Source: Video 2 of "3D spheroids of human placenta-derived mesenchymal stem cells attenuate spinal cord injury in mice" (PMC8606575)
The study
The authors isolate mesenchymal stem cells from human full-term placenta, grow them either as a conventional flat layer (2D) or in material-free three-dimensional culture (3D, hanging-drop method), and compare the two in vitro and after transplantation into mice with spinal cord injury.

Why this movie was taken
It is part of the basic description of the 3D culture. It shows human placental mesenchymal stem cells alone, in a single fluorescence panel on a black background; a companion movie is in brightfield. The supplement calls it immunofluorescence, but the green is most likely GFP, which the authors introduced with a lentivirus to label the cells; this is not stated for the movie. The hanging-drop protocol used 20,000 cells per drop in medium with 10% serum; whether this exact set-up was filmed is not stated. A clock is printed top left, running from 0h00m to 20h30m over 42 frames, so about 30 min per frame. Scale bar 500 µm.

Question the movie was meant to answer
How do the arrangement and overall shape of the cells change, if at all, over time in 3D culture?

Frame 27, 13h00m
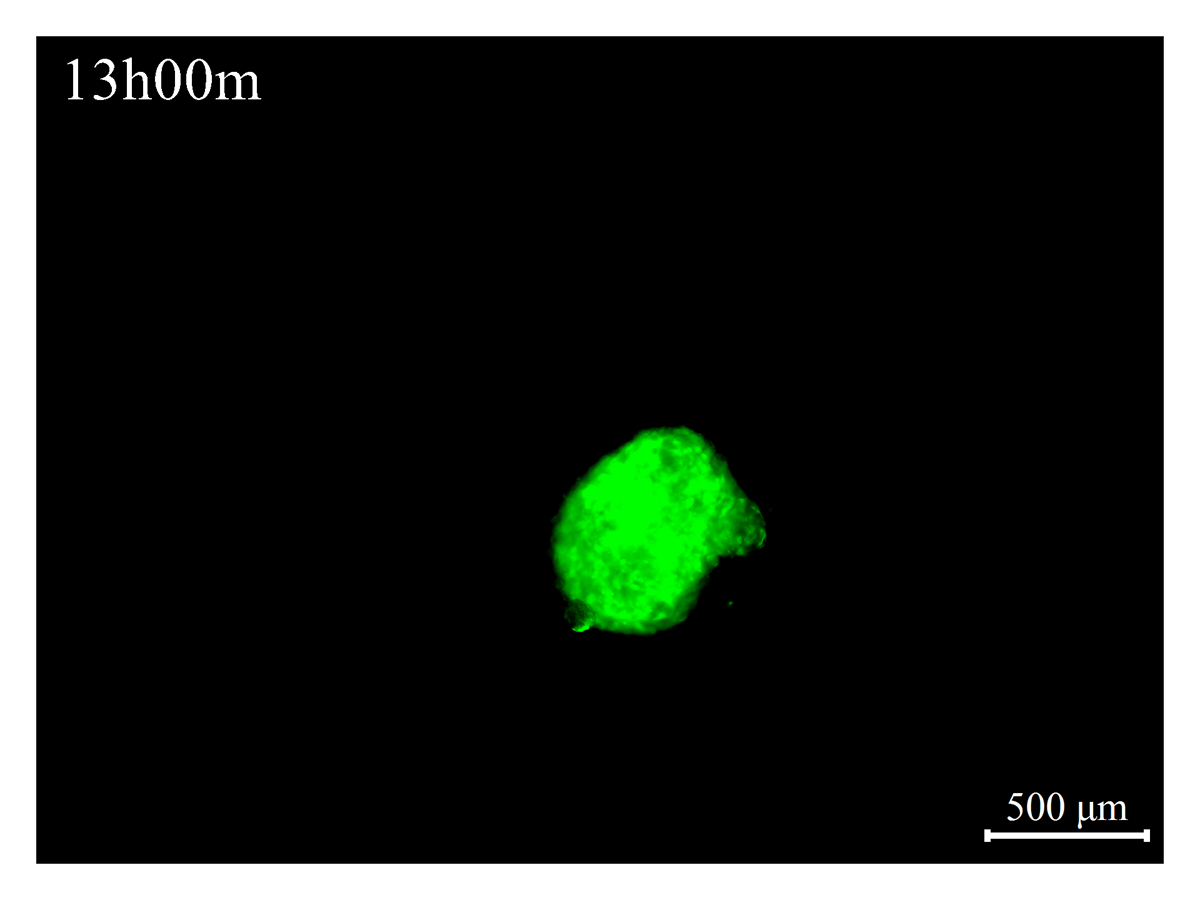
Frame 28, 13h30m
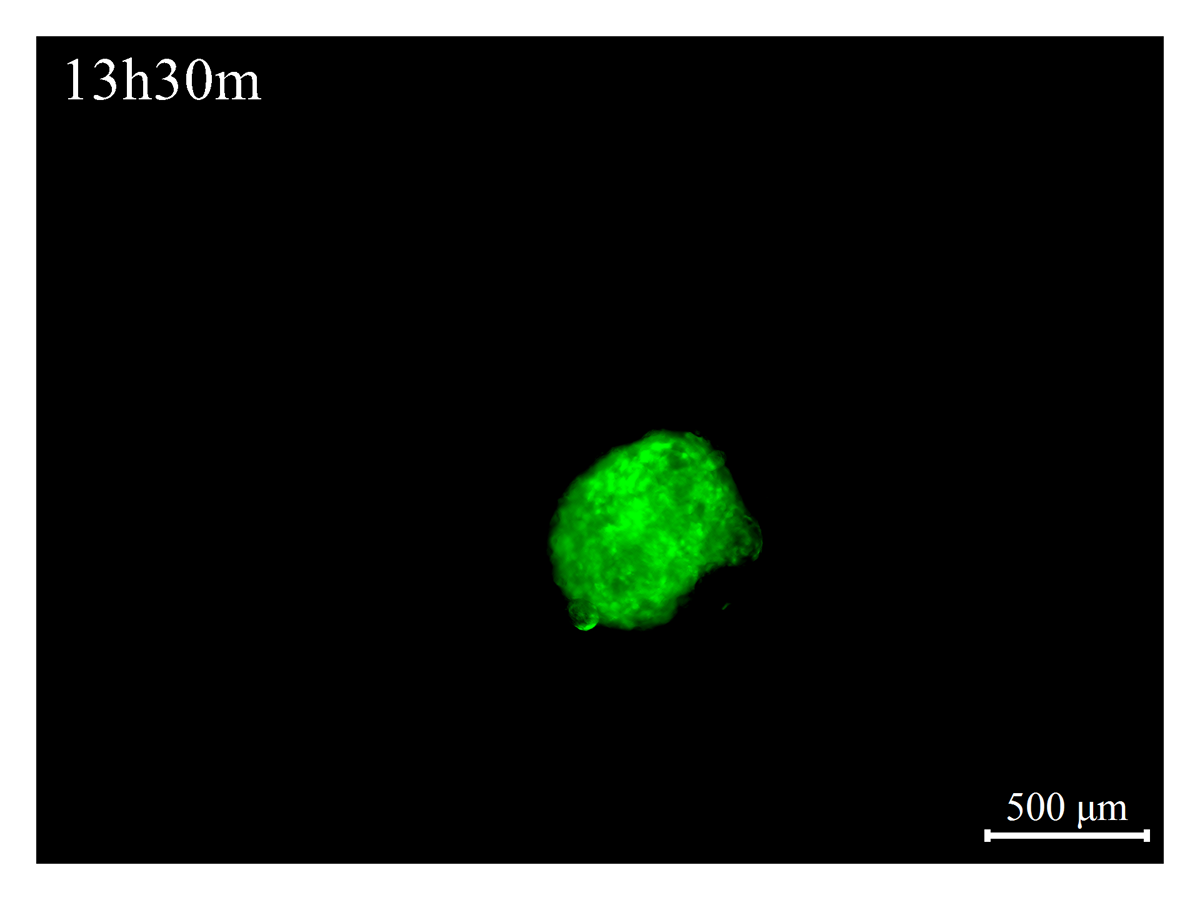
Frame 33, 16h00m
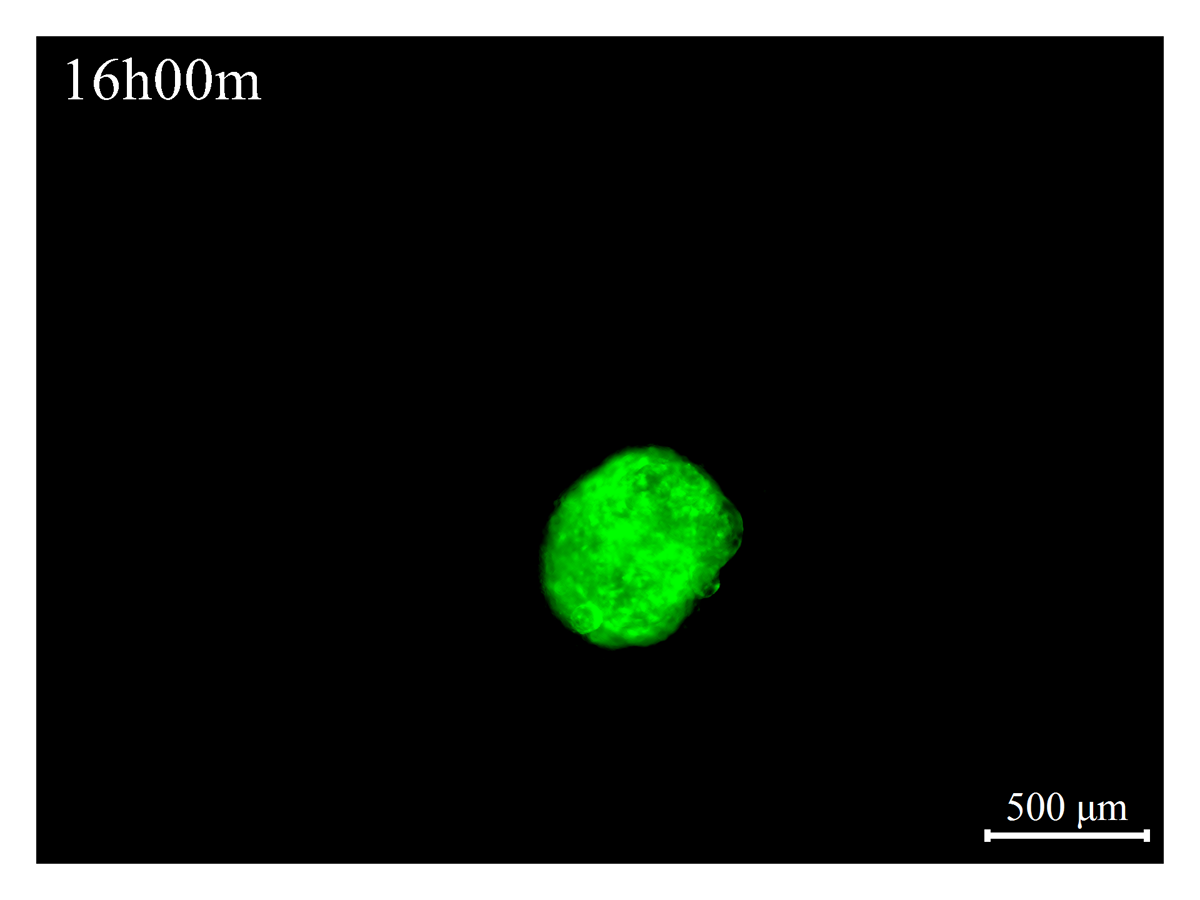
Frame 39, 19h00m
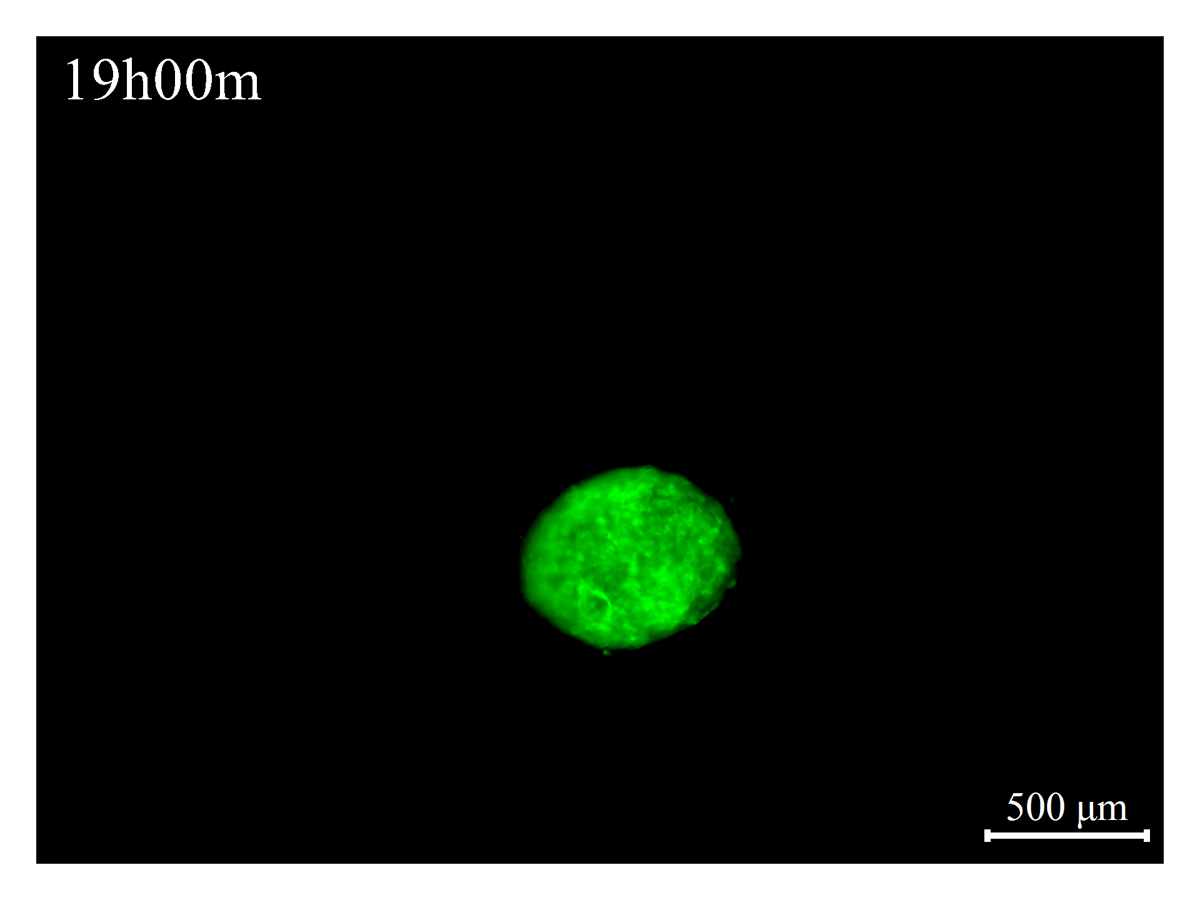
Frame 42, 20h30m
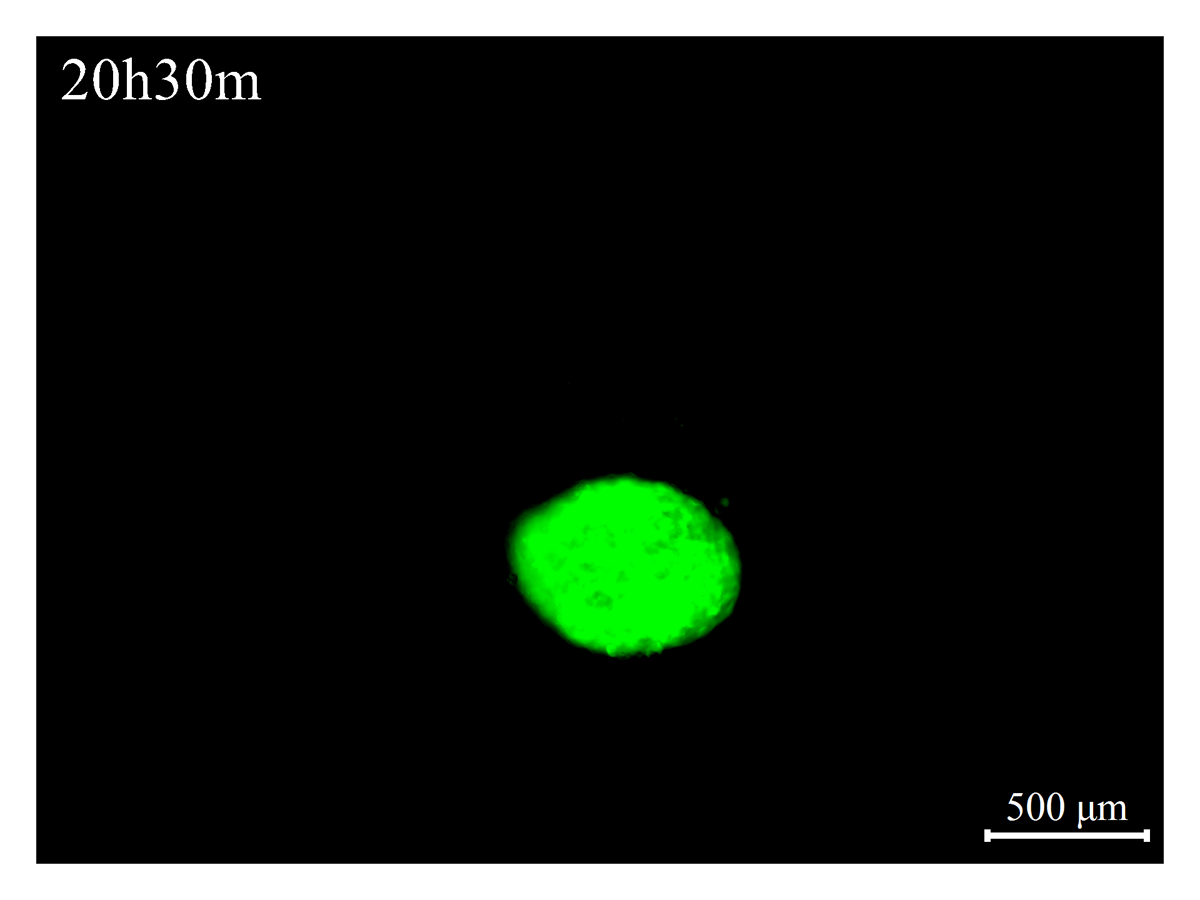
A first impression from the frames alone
The nearly relaxed aggregate elongates again, by one-sided advance of a single flank. Seen: at 16h00 the oval is about 650 by 545 µm (ratio about 1.2). The notes give about 680 by 545 at 19h00 and 730 by 550 at 20h30 (ratio about 1.3). From about 13h30 the left flank advances roughly 100 µm (my contact-sheet estimate), and from 16h00 the right edge stays almost fixed. The advancing edge looks softer and dimmer than the textured right edge at 17h30-19h30. Established knowledge: a passive cohesive droplet under surface tension should become rounder with time. Inference: lengthening while the surface keeps smoothing means another process competes with rounding. Candidates are collective spreading on a surface, slow toppling of a flattened body, anisotropic contraction of aligned cells, or the added bulk of late clumps. The notes treat much of this as axis swing or tilt and do not point out that it runs against relaxation.

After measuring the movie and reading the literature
Stem-cell ball looks longer again after rounding
After one clump of placental stem cells had nearly rounded up, its outline grew longer again over the last four and a half hours; the visible tissue was turning, shrinking in one direction and partly rolling over, so a flat image cannot tell whether the clump really lengthened or just showed another side.

The missing test comes first: there is no view of depth and only one aggregate, so the cause cannot be settled. What is seen is secure.

Loose clumps of placental stem cells normally pull in and round up, and the paper calls this one a 'standard sphere' at about 16 h. From then on its outline becomes longer. In the brightfield movie of the same aggregate it goes from 654 by 551 to 729 by 536 µm, and the length-to-width ratio rises from 1.19 to 1.36 in 9 of 9 intervals. Four of four thresholds agree on the rise, though the strictest shows an early fall first. In fluorescence the ratio rises in 7 of 9 intervals and is nearly flat until 18 h. The left edge advances about 108 µm, the right hardly moves. An earlier rise occurs while the side arm is drawn in.

What does the tissue do? Its fluorescent texture turns about 26-28° clockwise while the outline axis turns about 60°. Tissue visible at the start shortens about 15% across one axis and hardly lengthens along the other; it falls behind the advancing left outline in 3 of 3 window sizes. Between the edges it moves right, fastest in the middle, in 7 of 7 usable intervals, as the near face of a rolling body would; the fitted roll sums to about 22°. The left rim is out of focus and a blurred lobe appears there. All this suggests that another side is coming into view.

But results also go against that reading. One-directional strain explains more of the motion than roll does, in 6 of 7 intervals, and both together still leave 43% of the residual. Tracking backward from the end, including the new left strip, gives lengthening of 16-22% on one axis, which unrolling from the rim or true stretching could both produce. I therefore put a change of view first at about 50%, and real change of shape, by contraction along one axis with tissue pushed out at the flank, at about 38%. Spreading, late clumps and artefact fit less well.

The reader's observation stands. The inference that another process competes with rounding is neither shown nor excluded, because a projected outline need not follow the true shape. The figures opened do not plot spheroid formation. The nearest known work is on mesenchymal spheroids that depart from droplet behaviour during fusion. What remains new is one unexplained late lengthening in projection, with a practical warning: roundness at one time is a weak measure of a finished sphere.

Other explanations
(a) Real change of shape: contraction along one axis with tissue squeezed or stretched out to the left: about 38%. For: strain is the larger term; vertical shortening of about 2-3% per frame in 7 of 7 fitted intervals, with little horizontal change, reproduced in reversed flow for most pairs; synthetic tests recover strain to about 0.2%; backward tracking shows lengthening. Shortening alone applied to the frame 33 outline gives AR 1.22-1.23 (observed 1.26-1.32 at frame 41) but a shorter body, 199-204 px. Against: a tilt also foreshortens, and the roll term is consistent.
(b) Collective spreading on a surface: about 6%. For: the left edge advances over stationary background. Against: no thin sheet seen, blurred front out of debris focus, texture behind it does not follow.
(c) Late clumps adding bulk: about 4%. Two small clumps merge at lower left and lower right; none seen arriving at upper left; arrival from above not excluded.
(d) Imaging artefact as sole cause: about 2%. Both channels and 4 of 4 thresholds agree. Drop shading changes; the debris strain control is contaminated by fixed pattern, so slight optical distortion is not strictly excluded.

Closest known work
Nearest: PMC7387529 (opened, passages): fusing mesenchymal spheroids depart from the liquid-drop model, are slow and pass through elongated intermediates. Same: mesenchymal aggregates are not simple droplets. Different: mature pairs fusing. What is left as new is only a late rise of projected elongation in one aggregate after near-rounding, cause unknown.
PMC6023212 (opened, passages): automated axes, area, circularity over 16 h; average circularity rises to a steady state; no single-aggregate reversal in passages read.
PMC7787963 (opened, passages): fibroblast aggregates compact to round spheroids within 24 h.
PMC9832972 (opened, passages): oriented contractile filaments give anisotropic surface stress and non-droplet shapes; relevant to rival (a).
PMC6308197 (abstract only): contraction of rod microtissues.

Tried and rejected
Gain or threshold artefact: rejected. My own first claim, that visible tissue does not stretch: withdrawn as a general statement, because backward tracking shows 16-22% lengthening on one axis; it holds only for tissue already visible at frame 33. Pure roll: rejected, fits worse than strain in 6 of 7 intervals. Pure strain: rejected as complete, roll term consistent in 7 of 7 and residual falls to 0.43; 43% of residual is unexplained even by both. First segmentation caught the white frame border. Debris control unreliable. Pairs 39-40 and 41-42 give unreliable flow and were left out of the model fit, but 39-40 is in the cumulative tracks. Searches found no report of late re-elongation; the one on rotating aggregates returned nothing relevant, so absence is weak evidence.

